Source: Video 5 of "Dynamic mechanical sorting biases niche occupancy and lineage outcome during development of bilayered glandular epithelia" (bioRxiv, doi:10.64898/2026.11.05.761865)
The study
The authors film mouse embryonic glands (mammary, lacrimal, salivary, prostate) and matched organoids to study how the outer (basal) and inner (luminal) compartments of these epithelia are organised while the tissue grows and branches.

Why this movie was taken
It is part of the basic description of unperturbed tissue. It shows a salivary gland explant, taken from a mouse embryo at E13 and cultured for 2 days with its own surrounding mesenchyme at an air-liquid interface (label: E13+2d). No treatment is stated. Magenta is NLS-mKate2, a nuclear marker. Green is Hes1-emGFP, a reporter of Notch activity that the authors use as a marker of luminal commitment. Single panel, confocal; probably one optical section, though the caption does not say so. Images every 5 min; the printed clock (read as h:min) runs from 00:00 to 05:55. Scale bar 50 µm.

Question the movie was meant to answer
Where is the Hes1 reporter signal in the tissue, and how do the signal, the cells and the tissue shape behave over about 6 h?

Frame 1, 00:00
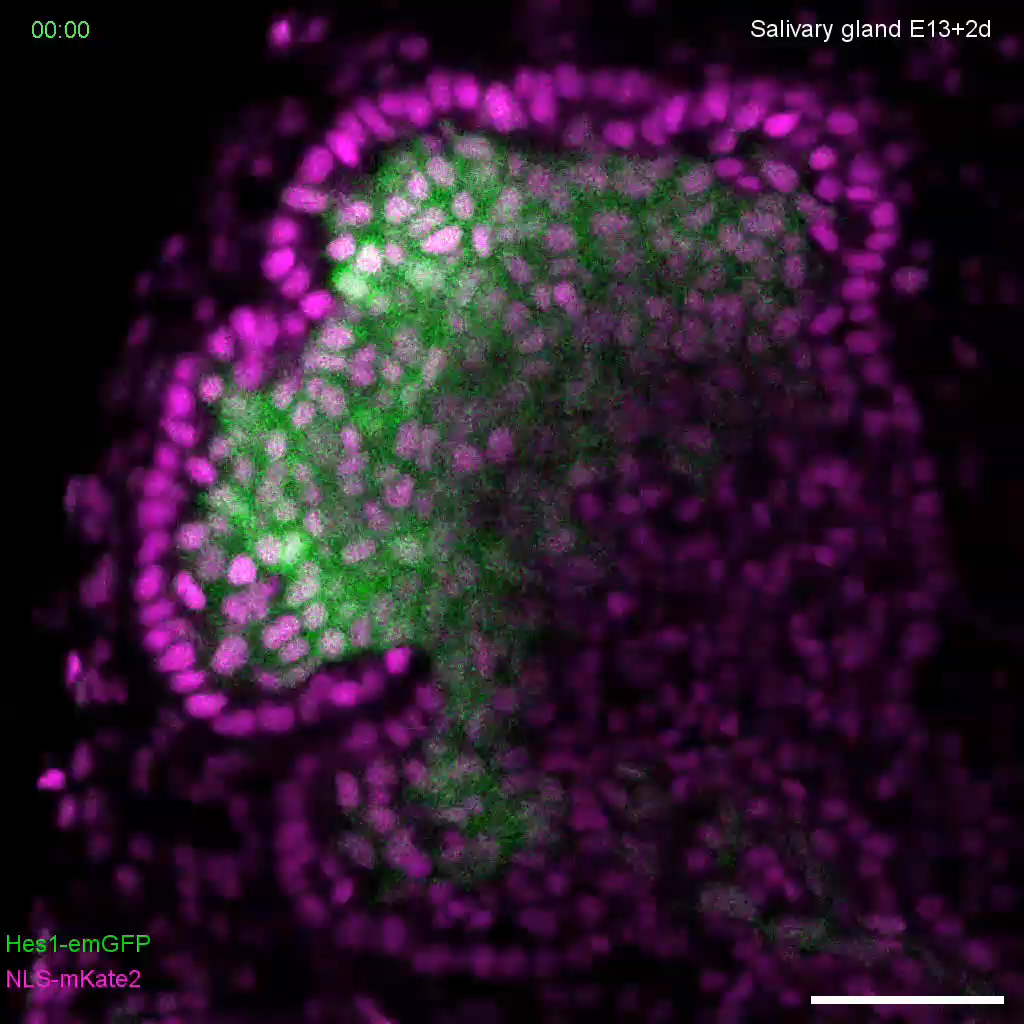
This embryonic salivary gland is a solid, branching epithelium embedded in its own mesenchyme. In such glands, an outer basal layer contacts the basement membrane and mesenchyme and encloses a mass of inner cells that later form ducts and acini. Work on salivary buds indicates that branching occurs as the basal sheet expands and folds inward into clefts, with surface cells also exchanging with the interior. Notch signals between touching cells and can switch on Hes1, so the reporter marks cells leaning toward luminal fate; because GFP probably outlasts Hes1 itself, it reports recent history rather than instantaneous signalling. The movie asks whether this pattern holds while cells move and the bud changes shape.

The two compartments are already separate. Basal cells form a mostly single row of closely packed nuclei with little or no detectable Hes1 reporter, whereas inner cells carry it in cytoplasm and nuclei. Inner cells differ in level, with a few very bright ones near the rim, so Notch activity or reporter accumulation is probably uneven. The basal row dips inward between two lobes, marking a shallow cleft, and Hes1-positive cells continue through a narrow neck toward a neighbouring lobe. No open lumen is evident. The dimmer centre loses both markers, so depth or focus may explain it better than low Notch.

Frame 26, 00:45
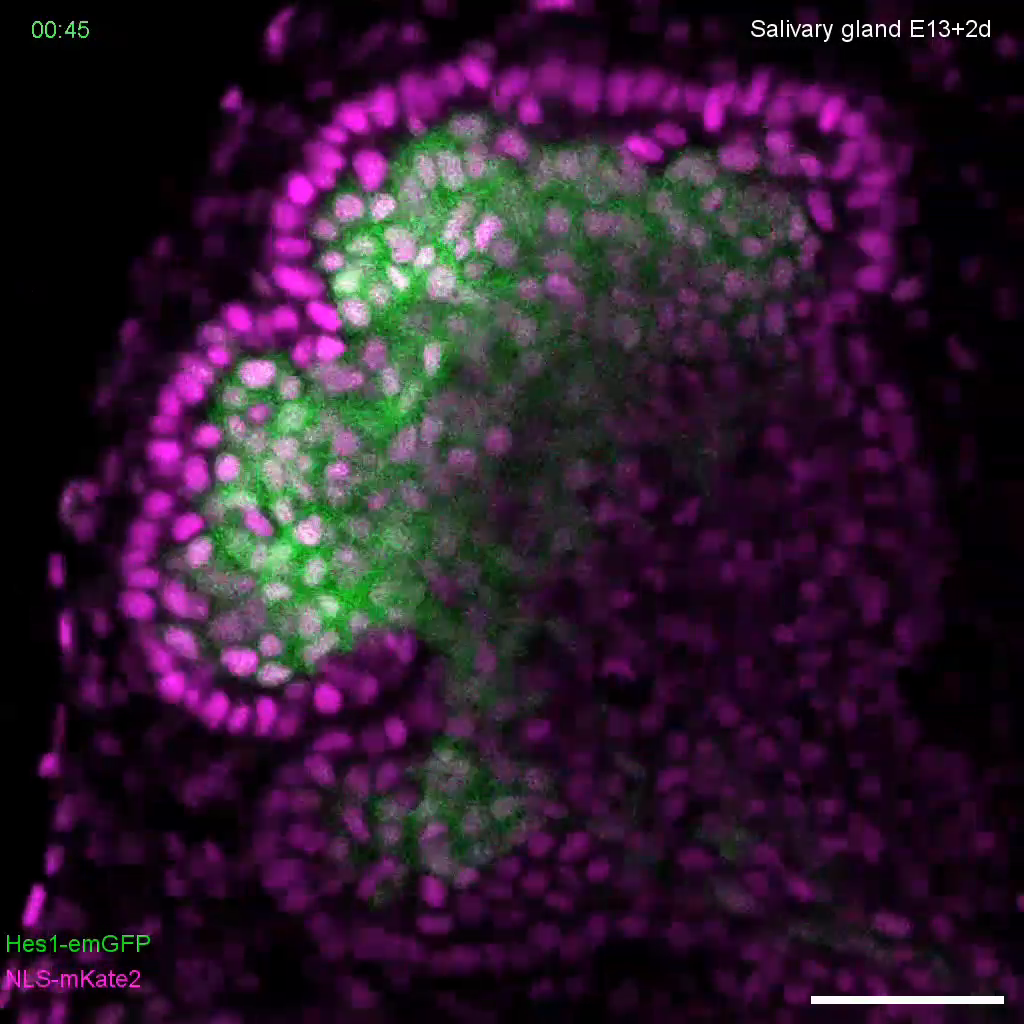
The two lobes are being partitioned more clearly while Hes1 stays an inner-compartment signal. The basal layer at the cleft has moved inward, and its nuclei now line a sharper notch while the lower lobe rounds outward; the Hes1-free fold between the lobes deepens from about 22 to 27 µm. This fits local infolding plus expansion of the basal sheet. Hes1-positive cells still connect the lobes beneath the notch, so they remain one epithelium.

Inside the basal row of the lower lobe, bordering the Hes1 domain, rounded areas of dim, diffuse mKate2 appear by about 00:25 and persist to 00:45, carrying roughly half the reporter of bright inner cells. These could be cells in mitosis: once the nuclear envelope breaks down, an NLS protein spreads through the cell. However, no compact nucleus is seen breaking down there, no daughters separate, and over 20 minutes is long, so inner nuclei slightly out of plane are as likely. In other salivary bud studies, surface cells divide just beneath the surface and their daughters return to it. Several Hes1-low nuclei just inside the row could belong to such a traffic, but none is seen leaving or re-entering.

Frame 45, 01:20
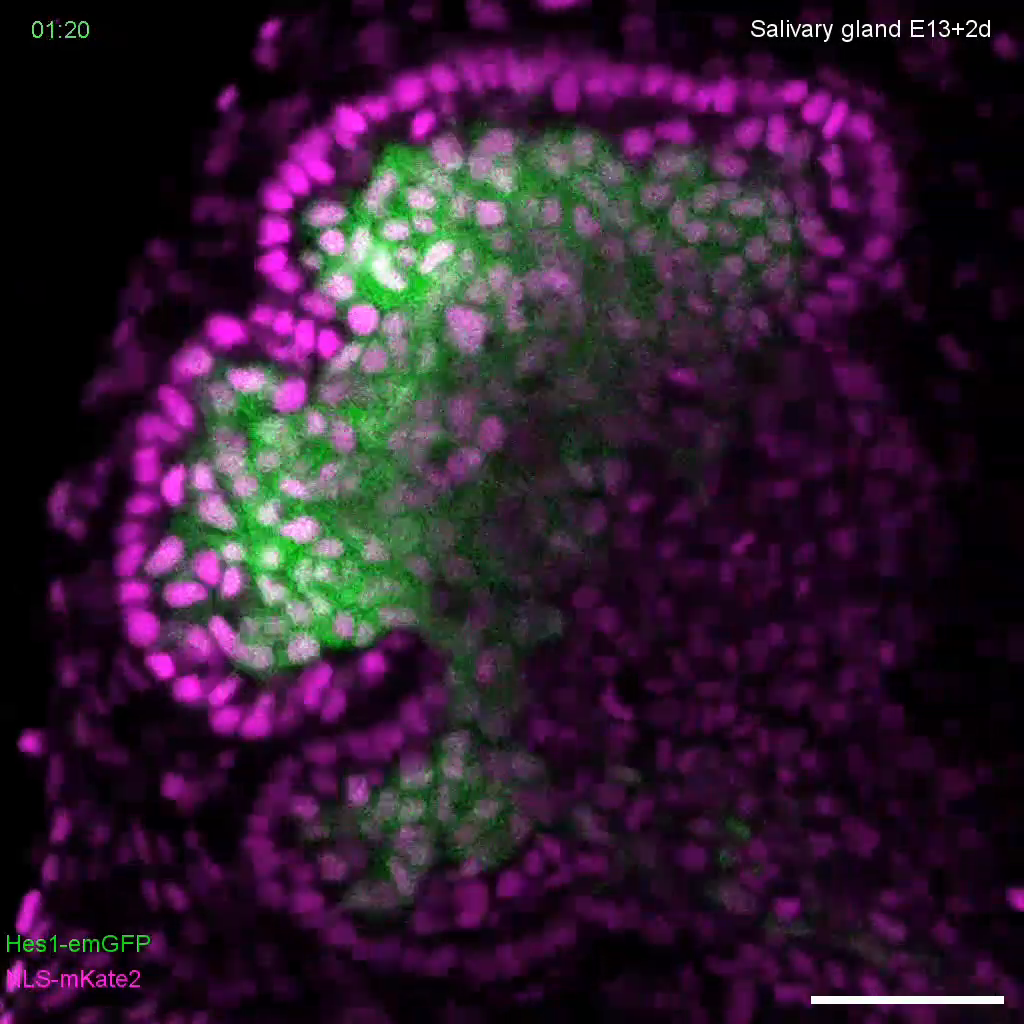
A basal cell probably divides within the sheet while the epithelium remodels. At about 01:00, mKate2 becomes dim and diffuse in a large Hes1-negative patch within the outer row of the lower lobe, beside the cleft; by 01:15–01:20 compact nuclei occupy that site. Loss and recovery over some 15 minutes fits nuclear envelope breakdown and reformation, although daughters cannot be traced. The earlier diffuse areas deeper in the lobe have given way to compact nuclei.

A cell at the tip of the main cleft changes position: a nucleus crowded against the lower lobe's wall at 01:00–01:05 shifts several micrometres past the tip and by 01:20 lies rounded against the upper lobe's Hes1-positive cells. It already carries more reporter than the basal row, though less than the bright cells beside it, so this may be an early basal-to-inner transfer. Other Hes1-low nuclei sit between the lower lobe's basal row and its core without obvious induction.

The upper lobe bulges slightly further over the cleft, whose tip is crowded with basal nuclei and only a few micrometres deeper. Hes1 brightens in a small inner cluster nearby, through reporter accumulation or cells entering focus.

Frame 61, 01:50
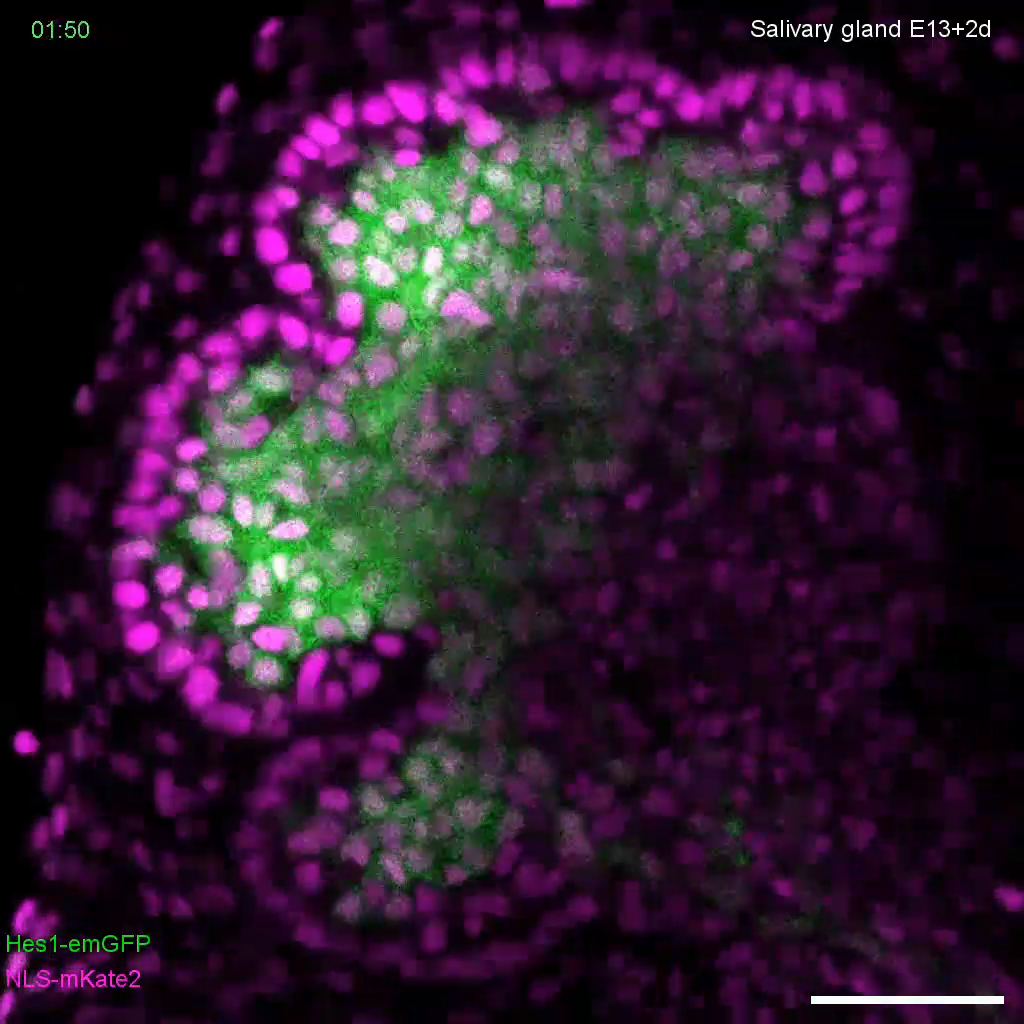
The epithelium keeps remodelling its basal sheet without losing its two compartments. Basal nuclei at the main cleft, crowded at 01:20, resolve into two rows that meet at a narrower tip as the lobes bulge on either side, so the infolding is sharpening more than deepening. From about 01:35, the basal row over the upper lobe also loses its smooth arc and by 01:50 dips inward, while the rest of the field changes no more than usual. This is probably the start of a second cleft.

Just beneath the main cleft's lower wall, a Hes1-low nucleus elongates by 01:35–01:40, and what is probably the same nucleus lies roughly 9 µm away at 01:50, dimmer and among Hes1-positive cells. Most of that path runs alongside the basal wall rather than deeper, so the cell is moving within the inner compartment without clear induction; its origin is unseen. The cell that passed the cleft tip earlier now sits at the end of the upper lobe's basal wall, still with intermediate reporter. A new diffuse mKate2 area at the lower lobe's Hes1 border, carrying some reporter, may be another mitosis.

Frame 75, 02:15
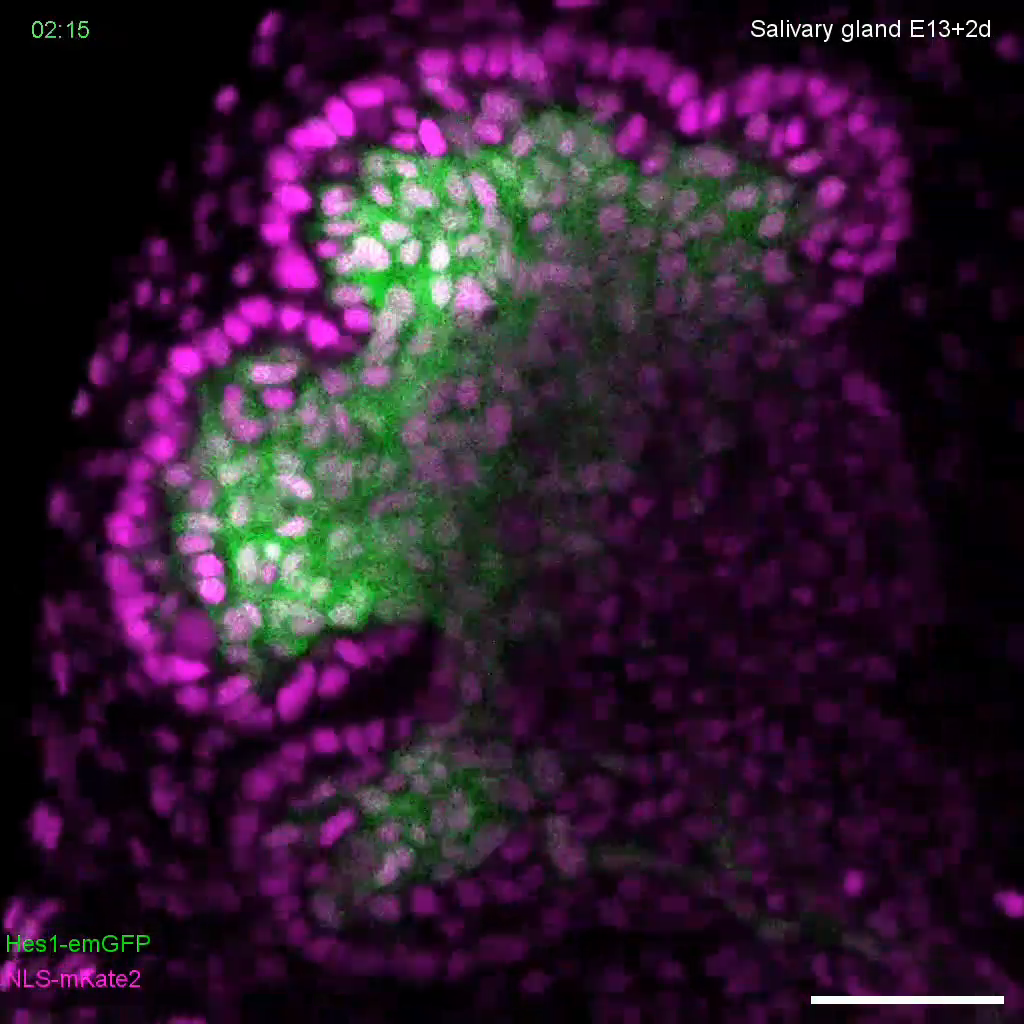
A basal-side cell leaves the outer row and rounds up, probably to divide, while the upper lobe begins to split. On the lower lobe's flank away from the main cleft, a Hes1-negative nucleus lies in line with the basal row at 01:45–02:00. It shifts inward and by 02:05 becomes a round cell about 10 µm across with mKate2 spread uniformly, while other nuclei close the row behind it. By 02:15 it lies roughly 7 µm inside its starting point, probably in mitosis. This matches the subsurface division of surface cells described in other salivary bud studies.

The diffuse area seen at 01:50 condenses along the edge of the Hes1 domain and by 02:15 is replaced by two compact, adjacent nuclei, probably sisters. Reporter stays near half the inner level throughout, so a cell with Notch history has probably divided and passed its reporter to both. A similar diffuse area beneath the upper lobe's basal row gives way to compact nuclei.

The second cleft suspected at 01:50 now looks real: the shallow dip has become a sharp notch lined by basal nuclei, with a rounded bud beyond it. The main cleft deepens little.

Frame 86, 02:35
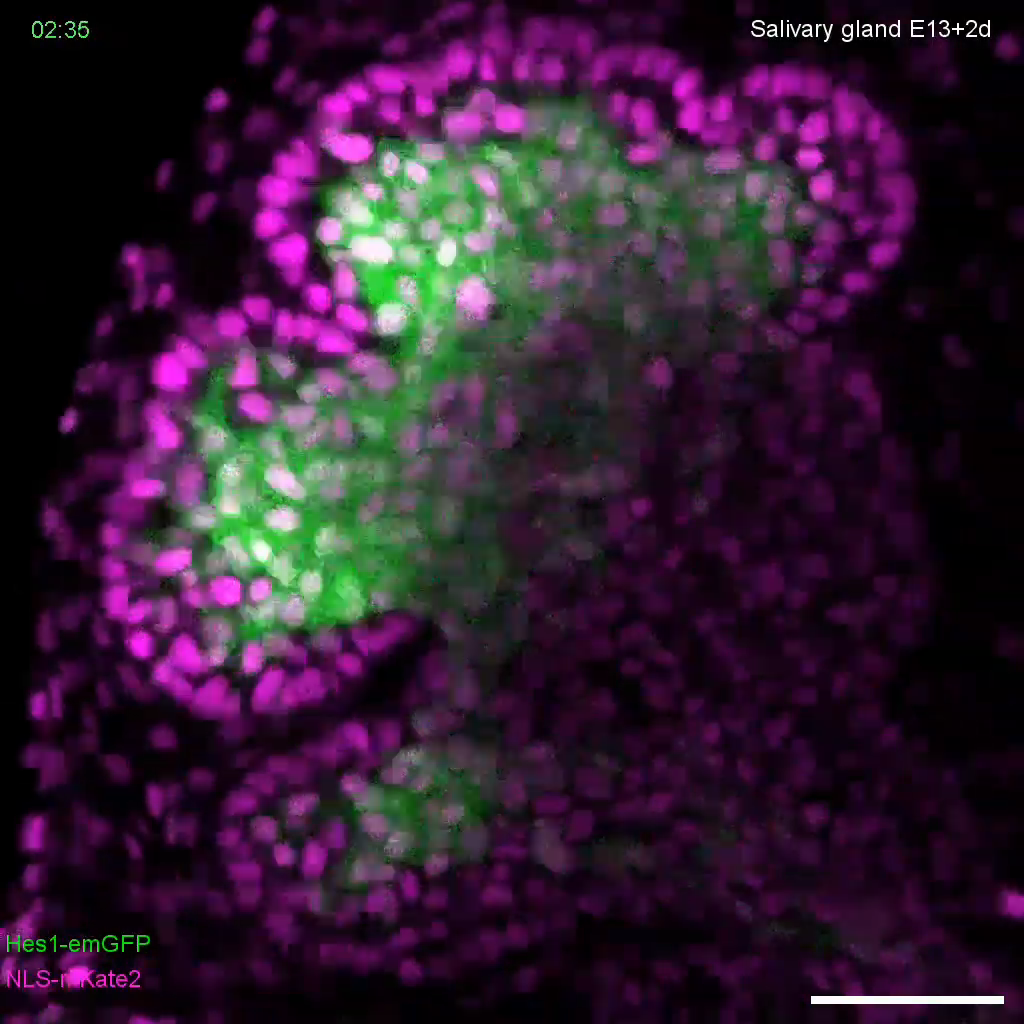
The cell that left the basal row finishes its mitosis, probably placing a daughter against the Hes1 domain. The rounded Hes1-negative cell persists to about 02:20. At 02:25 only a dim remnant stays at its site, while a bright, compact, Hes1-low nucleus appears roughly 10 µm further in at the Hes1 border. The separation itself falls between frames, but the authors' annotated close-up of this gland (Video S7) marks these two positions as daughters. An envelope-free interval of roughly 15–20 minutes fits mitosis. If the link is right, division has put a basal-derived cell beside Notch-reporting neighbours.

Beneath the main cleft, a small cluster of Hes1-low nuclei changes arrangement almost every 5 minutes, so these cells probably exchange neighbours readily. None visibly joins the basal row or gains reporter.

The clefts are not static. The upper lobe's basal row now runs down to the main cleft's tip, facing the opposite wall, and the Hes1-free fold lengthens from about 32 to 38 µm, as expected if basal cells extend along it. The second cleft also persists and deepens slightly. Hes1 remains confined to the inner compartment, so this local mixing has not blurred the overall pattern.

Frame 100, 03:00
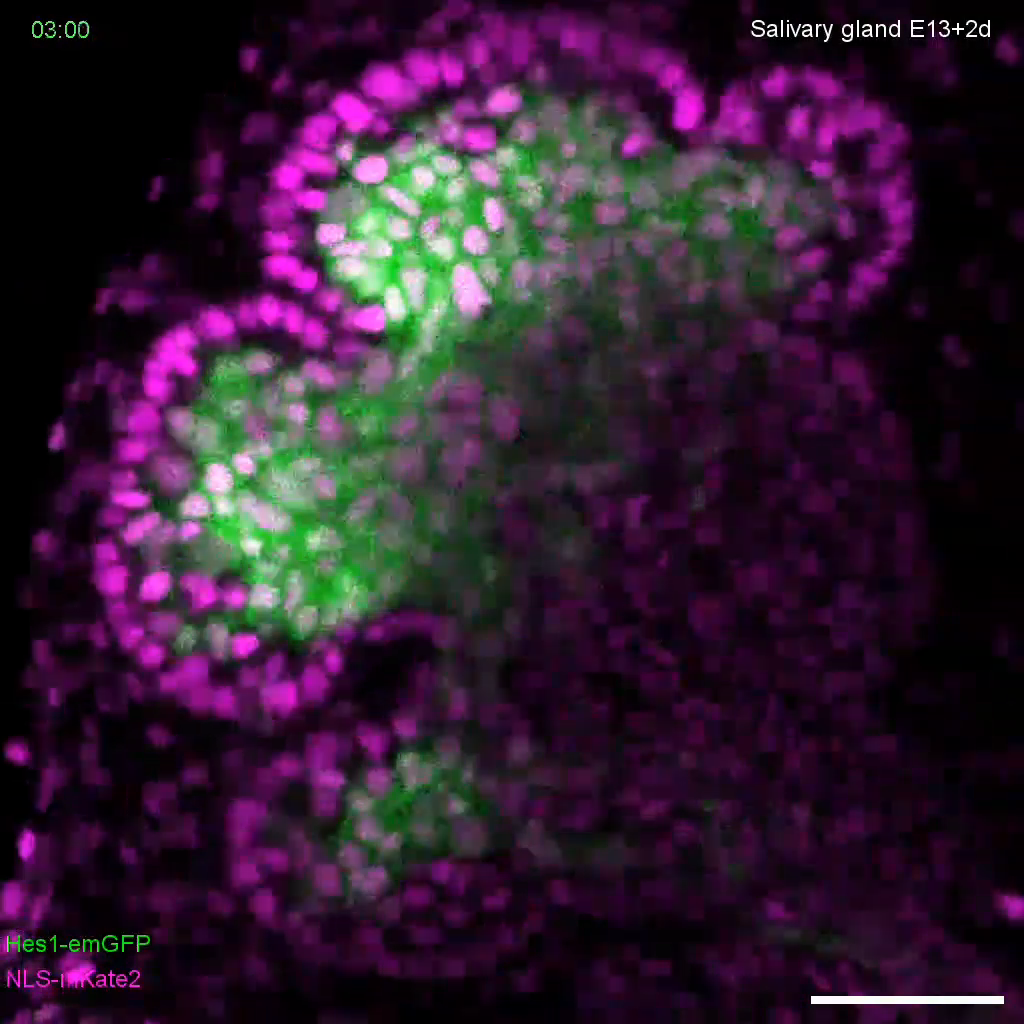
The epithelium stabilises its clefts, and division extends into the Hes1-positive compartment. At the upper lobe's rim, a compact nucleus with strong reporter at 02:50–02:55 is replaced at 03:00 by a rounded area about 9 µm across, where mKate2 drops by nearly half but reporter does not. Because the reporter fills cytoplasm as well as nucleus, loss of only the nuclear marker fits envelope breakdown better than a focus change. Notch-reporting cells have therefore probably not left the cell cycle. Similar pale areas at the lower lobe's Hes1 border are too blurred by compression to read.

In the Hes1-low cluster beneath the lower lobe's cleft-side wall, one of two nuclei turns diffuse by 02:40 and the area fades by 02:55, probably another mitosis.

At the second cleft, the upper lobe's basal row turns sharply inward and the small bud beyond rounds up. At the main cleft, two basal walls lie close together over a tip that has not deepened further. Beneath it, Hes1-positive cells look elongated along the neck, perhaps stretched or streaming between lobes. The abrupt softening of nuclei from 02:35 comes from compression, so it says nothing about the tissue.

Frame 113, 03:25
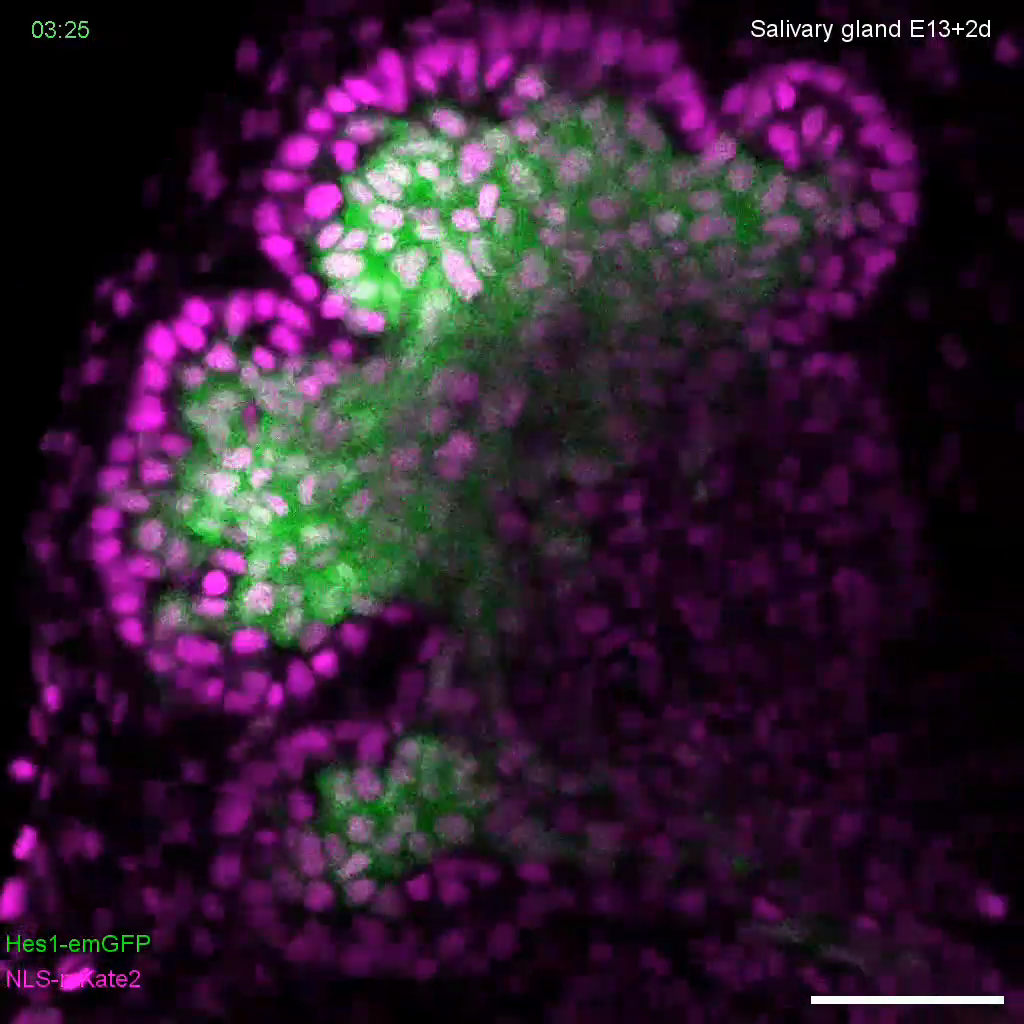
The basal sheet is becoming crowded and locally more than one nucleus deep, but its inward-lying cells are not switching on Hes1. On the upper lobe, above the main cleft, a bright Hes1-low nucleus lies inside other basal nuclei from about 03:10 and still abuts the Hes1 domain at 03:25. It shifts only a few micrometres, so this could be nuclear staggering in a packed layer or early inward movement; detachment is unproven. Over the crown of this lobe, several basal nuclei stand perpendicular to the surface, which also fits crowding.

On the lower lobe's flank, the probable daughter of the cell that left the row still borders the Hes1 domain, about an hour after it appeared. Its reporter remains near the basal level, so an hour of contact with reporter-positive neighbours has not visibly induced it. Another Hes1-low nucleus, closer to the main cleft and surrounded by reporter-positive cells, stays in place for about 20 minutes without gain, then narrows and dims.

The diffuse, reporter-rich area at the upper lobe's rim fades by 03:15, about 15 minutes after it formed, which fits mitosis of a Hes1-positive cell. Both clefts persist with little deepening.

